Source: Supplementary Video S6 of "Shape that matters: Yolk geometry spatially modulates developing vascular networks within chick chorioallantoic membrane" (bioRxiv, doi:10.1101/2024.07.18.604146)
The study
The authors culture whole fertilised chicken egg contents (embryo, yolk, albumen and the vascularised chorioallantoic membrane, CAM) outside the shell in transparent PDMS containers of different shapes, and ask whether container shape affects the vessel network.

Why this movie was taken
It belongs to a proof-of-concept test of a shape-shifting container, reported for one sample at embryonic day 4. Pneumatic actuators compress the container from circle to square for 1 h, then it returns to a circle. This file is listed as vessel perfusion in the right side of the CAM after actuation; whether the container is square or circular again is not stated. Single colour view by digital camera or microscope, with no stated fluorescent marker: vessels and circulating blood appear red-brown on a yellow-orange background. The framing differs between the first and last frames. No clock or scale bar is visible; frame interval and magnification are not given, and many frames are duplicates.

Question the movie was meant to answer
What do the vessels and the blood flow in them look like in this region after the container's shape has been changed?

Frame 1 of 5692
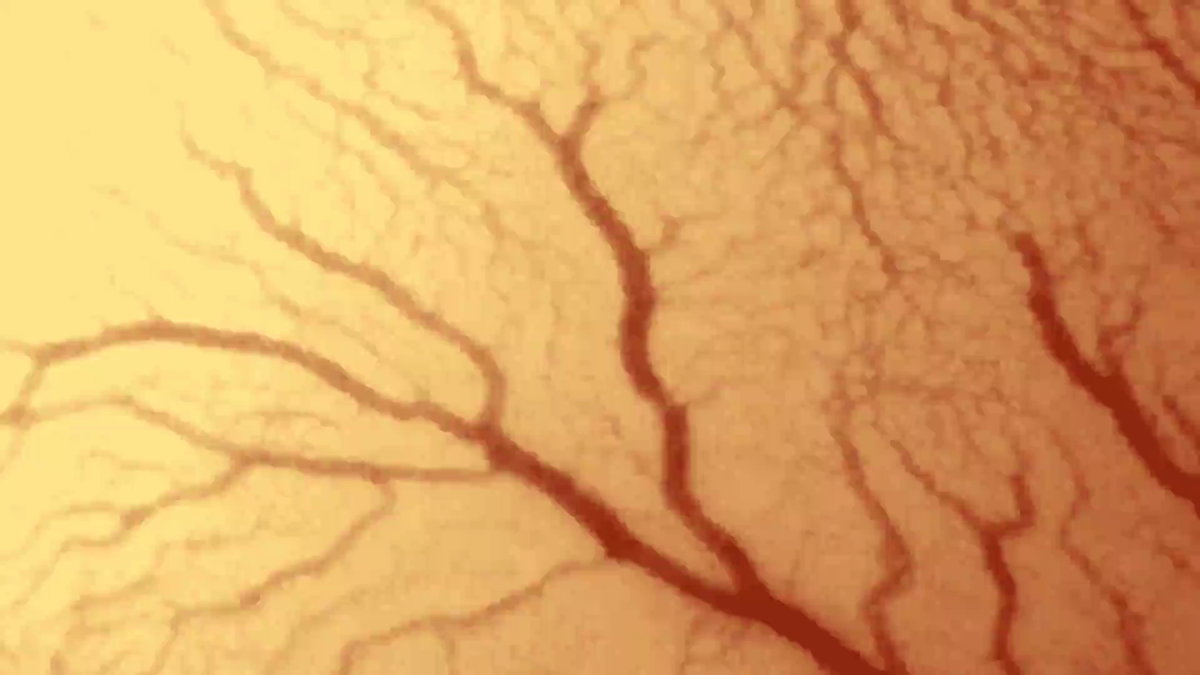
The extraembryonic circulation of the chick carries blood from the embryonic heart through branching arteries into a fine capillary plexus, then back through converging veins, exchanging gases and taking up yolk nutrients. Haemoglobin in the red cells supplies the contrast, so what we see is mainly the blood column inside each endothelial tube rather than the wall. The authors call this region CAM; at day 4 the allantois is normally still small, so much of this bed is probably yolk sac vasculature.

In developing vessels generally, endothelial cells sense shear and stretch, widening well-perfused channels and pruning poorly perfused ones. Squeezing the container could alter both, and the test here is whether the network still carries blood afterwards.

The network is now filled and hierarchical: thick trunks join at acute angles, taper into long branches and give way to a honeycomb-like mesh between them. The main trunks look continuous, with no obvious pooled blood to suggest rupture. The palest distal branches hold a thin blood layer, though bright illumination may hide finer ones. A single frame cannot show flow or its direction, so arteries and veins remain unassigned, and without a pre-actuation view I cannot attribute any feature to the shape change.

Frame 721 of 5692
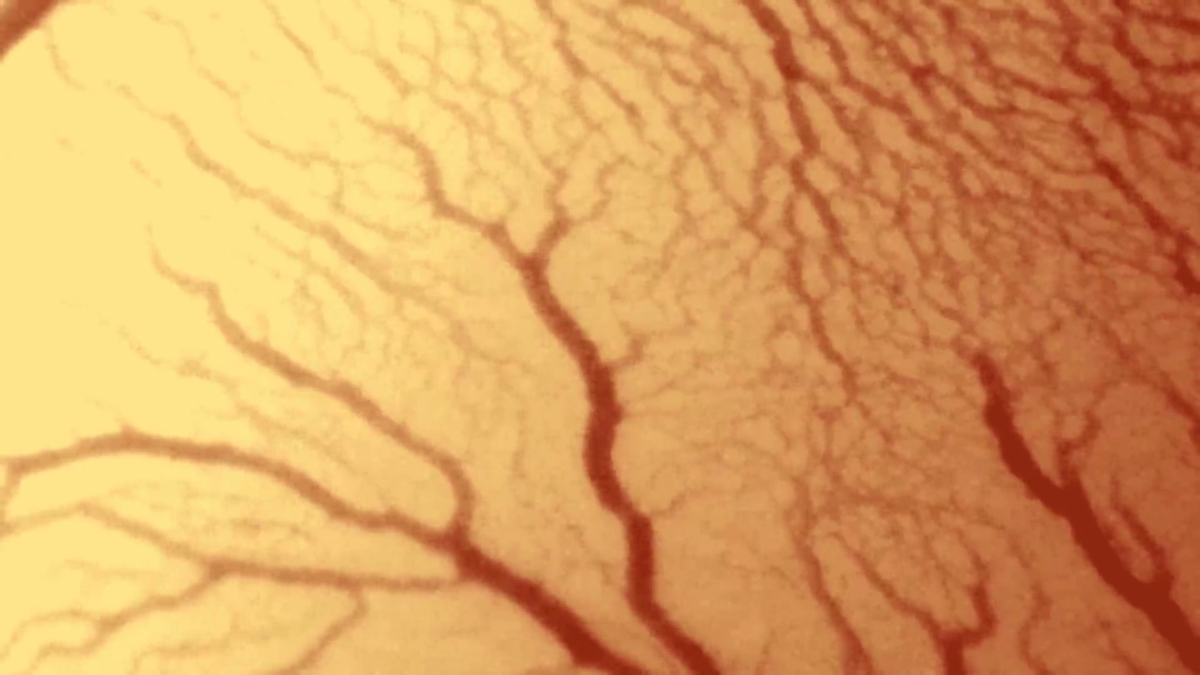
Blood is moving through this bed, and its direction begins to separate arteries from veins. Faint denser and sparser patches of red cells shift consistently inside the lumens: outward from the stem along the central trunk and the lower limb of the branching trunk, and more slowly toward the periphery through the plexus. The abruptly ending trunk seems to carry blood toward its tip too, though less clearly. Trunks that deliver blood from a wide stem to fine tips are arteries. In the channel between the central and abruptly ending trunks, cells move from the thin tail toward the wider end, so it is probably collecting.

A change of view and focus exposes plexus with many elongated meshes running roughly parallel and merging into wider channels. In chick extraembryonic membranes flow is known to enlarge favoured paths, so this is probably a remodelling zone, although membrane tension could also align the meshes. A corner of a much wider vessel appears beyond the palest branches. Trunks and forks keep their connections, without collapse or leakage.

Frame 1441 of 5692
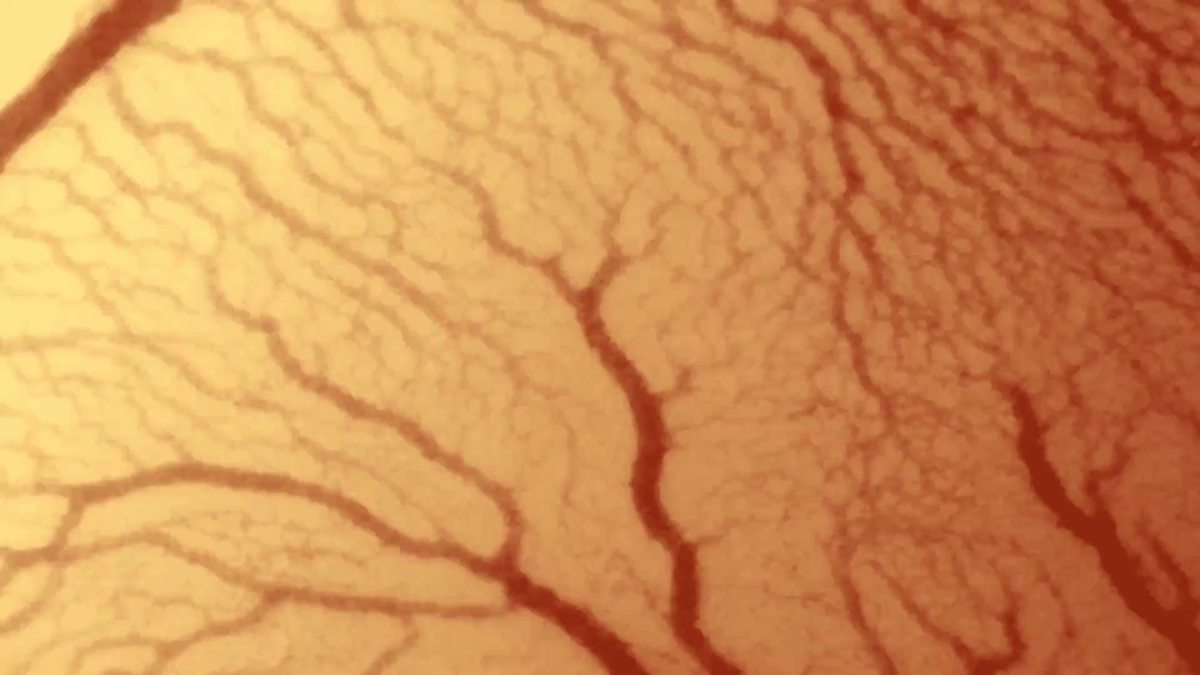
Blood keeps flowing outward through the plexus toward a broad marginal vessel that comes further into view. Red cell patches in the fine channels advance by roughly a channel width every ten frames of the file, and twice as far over twenty, while the central trunk carries blood faster from its base to its forked tip. The plexus therefore lies downstream of this trunk, which is an artery.

The view drifts and dims, and branches that seemed to fade into bare tissue now continue into a blood-filled mesh of long, narrow channels. These appear gradually across the whole overexposed side, without a spreading front of blood, so they were probably filled all along and hidden by glare. Forks and connections stay the same, which argues against sprouting.

Fine channels run steeply toward the marginal vessel, and no vessels are discernible beyond it, although glare could hide some. This fits the sinus terminalis, the thick vessel that bounds the vascular area of the chick yolk sac [PMC11785533], and supports a yolk sac identity. Flow in the marginal vessel itself cannot yet be read.

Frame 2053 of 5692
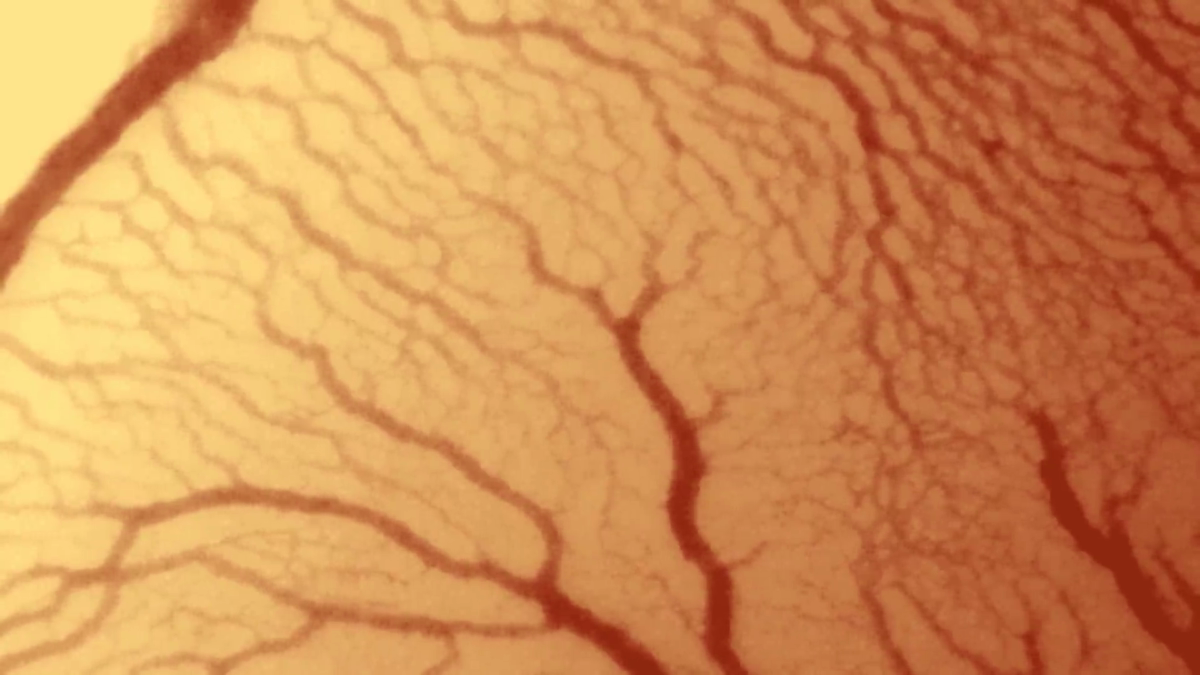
The arterial side and the path to the margin are now both readable. Red cell patches move outward in the central trunk and in both upper limbs of the branching trunk, and toward the marginal vessel in nearly all plexus channels between them. Blood thus leaves these trunks, crosses the plexus and reaches the rim, so the trunks are arteries and the rim is probably a collecting vein. Patches travel several times farther per step in the trunk branches than in the plexus, as expected when flow spreads into many fine channels.

Several plexus channels appear to open directly into the marginal vessel, while the central trunk forks and dissolves into mesh well short of it. More of the region beyond the rim is exposed and still shows no vessels, which strengthens the sinus terminalis reading, although the outside is close to saturation.

The same tissue islands and forks persist, so I see no remodelling. Darkness varies inside the marginal vessel, but its direction of flow is not readable here.

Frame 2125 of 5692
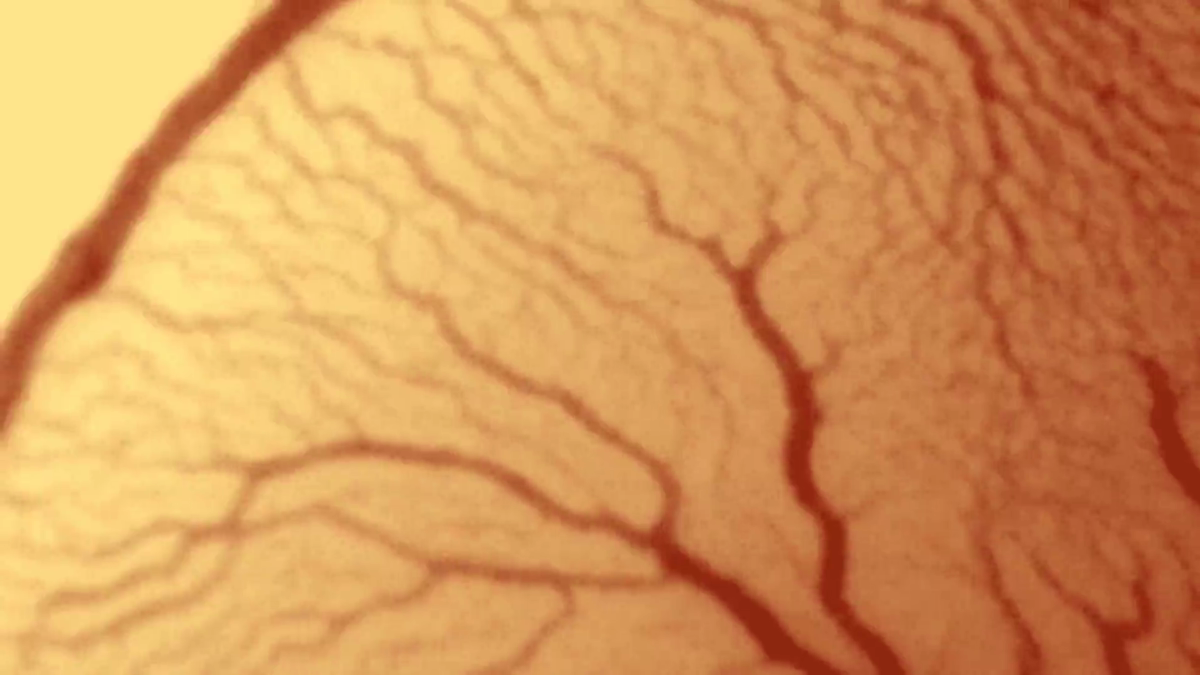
The circulation keeps its layout while the view sweeps across it and refocuses. The sweep brings back the junction, already visible at the start, where the central and branching trunks leave one stem. They are limbs of one arterial tree: one breaks up into plexus well inside the margin, while the other sends long branches toward it, so together they supply different depths of the same bed. For a moment another very wide vessel appears farther along the bed, at an angle to the rim, with only fine channels between it and the arterial branches. Its calibre suggests a major vitelline vessel, but it is seen too briefly to call artery or vein.

The marginal vessel has a short, darker, wider segment where a plexus channel seems to meet its inner side. This spot stays beside that channel as the view moves, so it is not a travelling cluster of red cells. A deeper lumen at an inlet or bend is likely, though a fold could look similar. The plexus looks fainter because focus softened, not because it emptied. Motion and blur hide blood movement here.

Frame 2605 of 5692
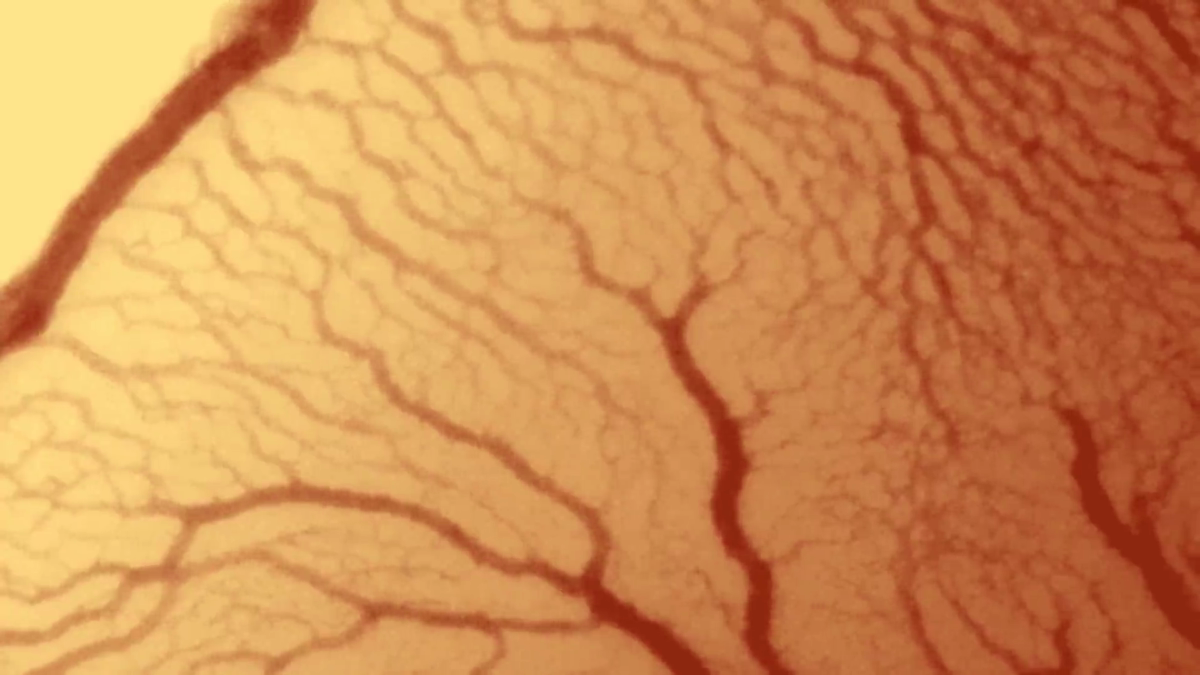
Blood continues to cross the plexus toward the marginal vessel, so the bed had not emptied when it faded. As focus sharpens, fine polygonal channels become distinct almost everywhere together, with no advancing front, and red cell patches in them keep the same outward course and pace as before. This is neither refilling nor sprouting. Short twigs along the central trunk lead into the mesh, so this artery probably supplies plexus along its length as well as at its forked tip.

The marginal vessel stays continuous, and its darker segment remains beside the same plexus channel even in better focus, favouring a local widening or bend over a passing cell cluster.

Near the dense plexus, the thick trunk seen since the start again appears to end abruptly. Earlier flow toward that tip suggests an artery, which probably breaks up into fine mesh there or dips to another depth. Flow in the other large vessels is less clear in this interval.

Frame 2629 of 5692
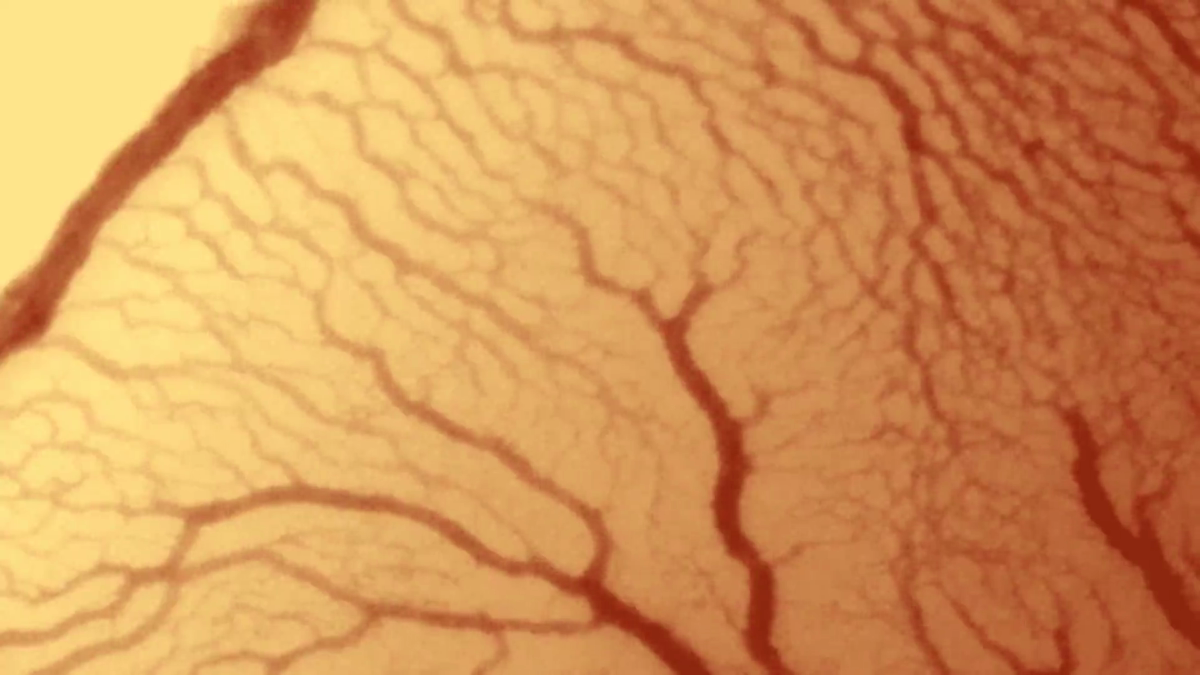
The circulation holds its filling and layout over this very short interval. No trunk visibly widens, narrows or empties. The view darkens briefly and then brightens, and the tissue between the channels changes together with the marginal vessel and plexus, so this is a lighting change and not a gain or loss of blood.

The thick trunk near the dense plexus still ends abruptly at the same place. A short interval cannot exclude a stalled column, but a fixed break-up into mesh or a dip to another depth remains more likely.

The mottling inside the channels comes from uneven red cell packing. Too few views fall in this interval to measure its movement, so the outward flow found in the plexus just before can neither be confirmed nor seen to stop here.

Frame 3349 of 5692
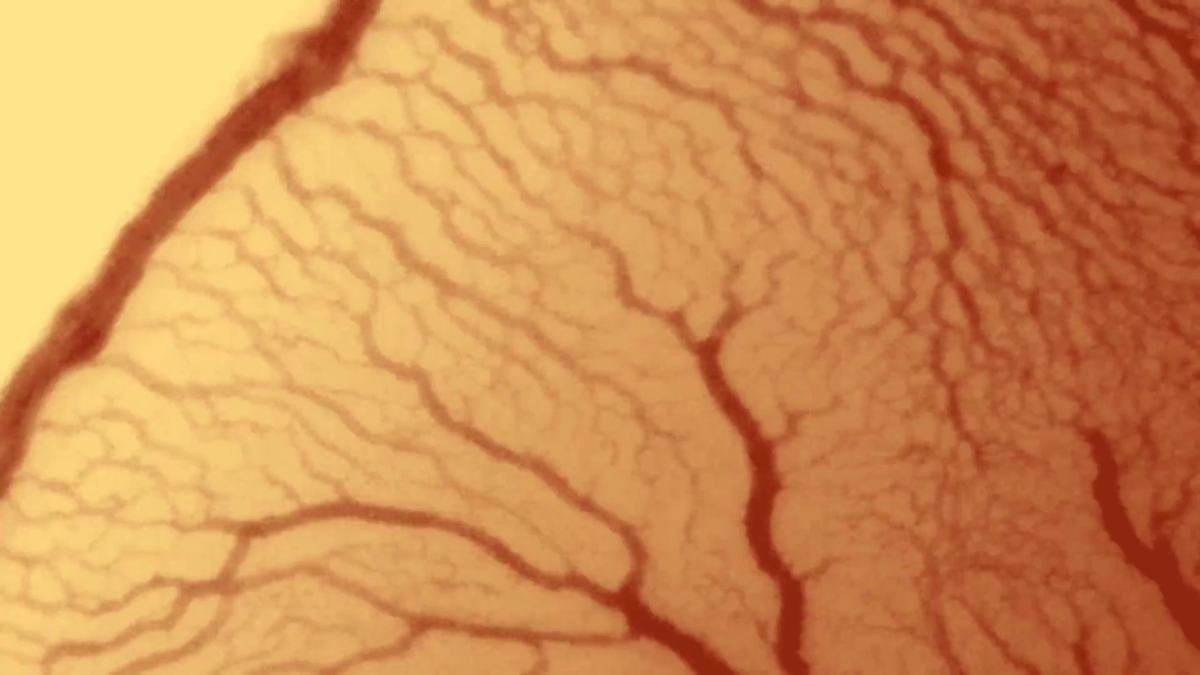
The marginal vessel is now seen to carry blood along the edge of the bed. Red cell patches run from its wide, fringed stretch past the dark inlet segment and onward, shifting one to two vessel widths every ten frames of the file. At the same time the central trunk and the limbs of the branching trunk carry blood outward, and the plexus passes it, several times more slowly, toward the rim. Artery, plexus and collecting rim therefore work as one continuous circuit, as in the chick yolk sac generally.

The dark segment stays beside its inlet and a second wide stretch lies where other channels meet the rim, so local widening at inlets is plausible. A faint fringe on its outer edge may be thinly filled channels or a fold.

Landmarks draw closer by about 2% between the rim and the inner trunks and about 1% at right angles. Earlier intervals shrank likewise. A slow tilt of the curved yolk or slight membrane relaxation could do this; a change in viewing distance alone should be more even.

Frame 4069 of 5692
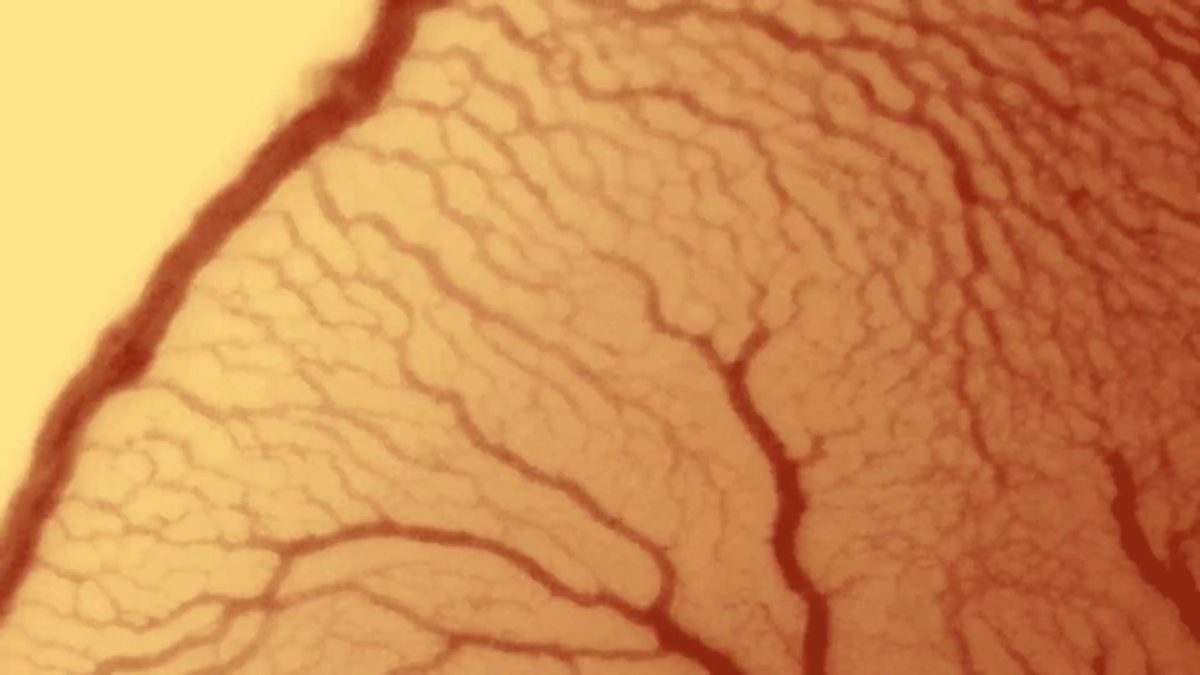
The same circuit keeps running while the view drifts toward its outer edge. Blood moves outward in the limbs of the branching trunk, crosses the plexus toward the rim in more than nine of ten suitably oriented channels, and runs along the marginal vessel away from its fringed stretch. The central trunk is too dark here for a firm reading, but nothing reverses, opens or empties. A steady direction in each part suggests that flow is established rather than sloshing back and forth.

The marginal vessel's dark segment and the faint fringe both travel with the vessel. The fringe is therefore probably part of the membrane, such as thinly filled channels or a fold, and pure defocus is less likely.

Landmarks continue to converge, more slowly than before: about 1.5% between the margin and the inner trunks and 1% at right angles. The persistent unevenness fits a slow tilt of the curved yolk surface, or slight membrane relaxation, better than viewing distance alone. So small a change cannot be tied to the container.

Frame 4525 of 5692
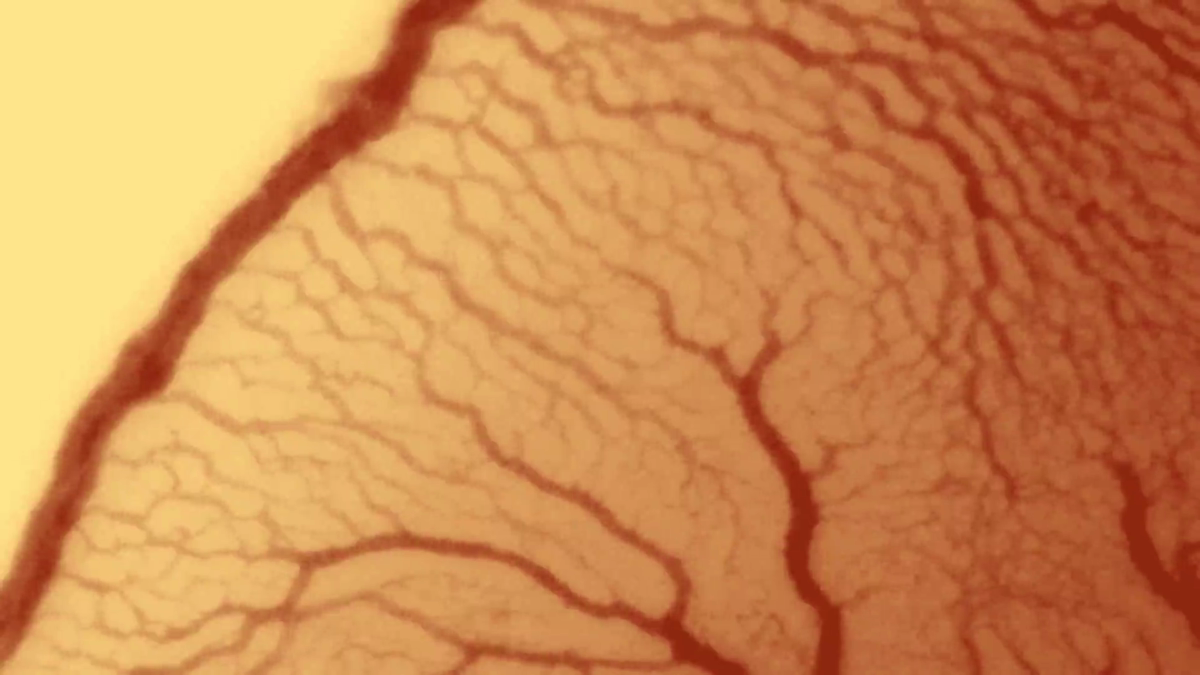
Blood flow persists in every readable part of the circuit. Red cell patches again move outward in the branching trunk, through the plexus toward the margin, and along the marginal vessel away from its fringed stretch. The darker patches that come and go between the rim's fixed wide spots are thus at least partly passing red cells, although no single patch can be followed far. Forks and connections persist, with no sprouting, pruning or leakage, and sharpness hardly changes, so neither constriction nor focus alters the channels. The dark segment stays beside the same plexus channel.

The slow convergence of landmarks is fading: about 0.5% in both directions in this interval, against 1 to 2% in the two longer ones before. A process that was uneven and then subsides could be the yolk or membrane settling after it was handled or actuated, but a gradual tilt or camera drift would look alike, and no undisturbed view is available for comparison.

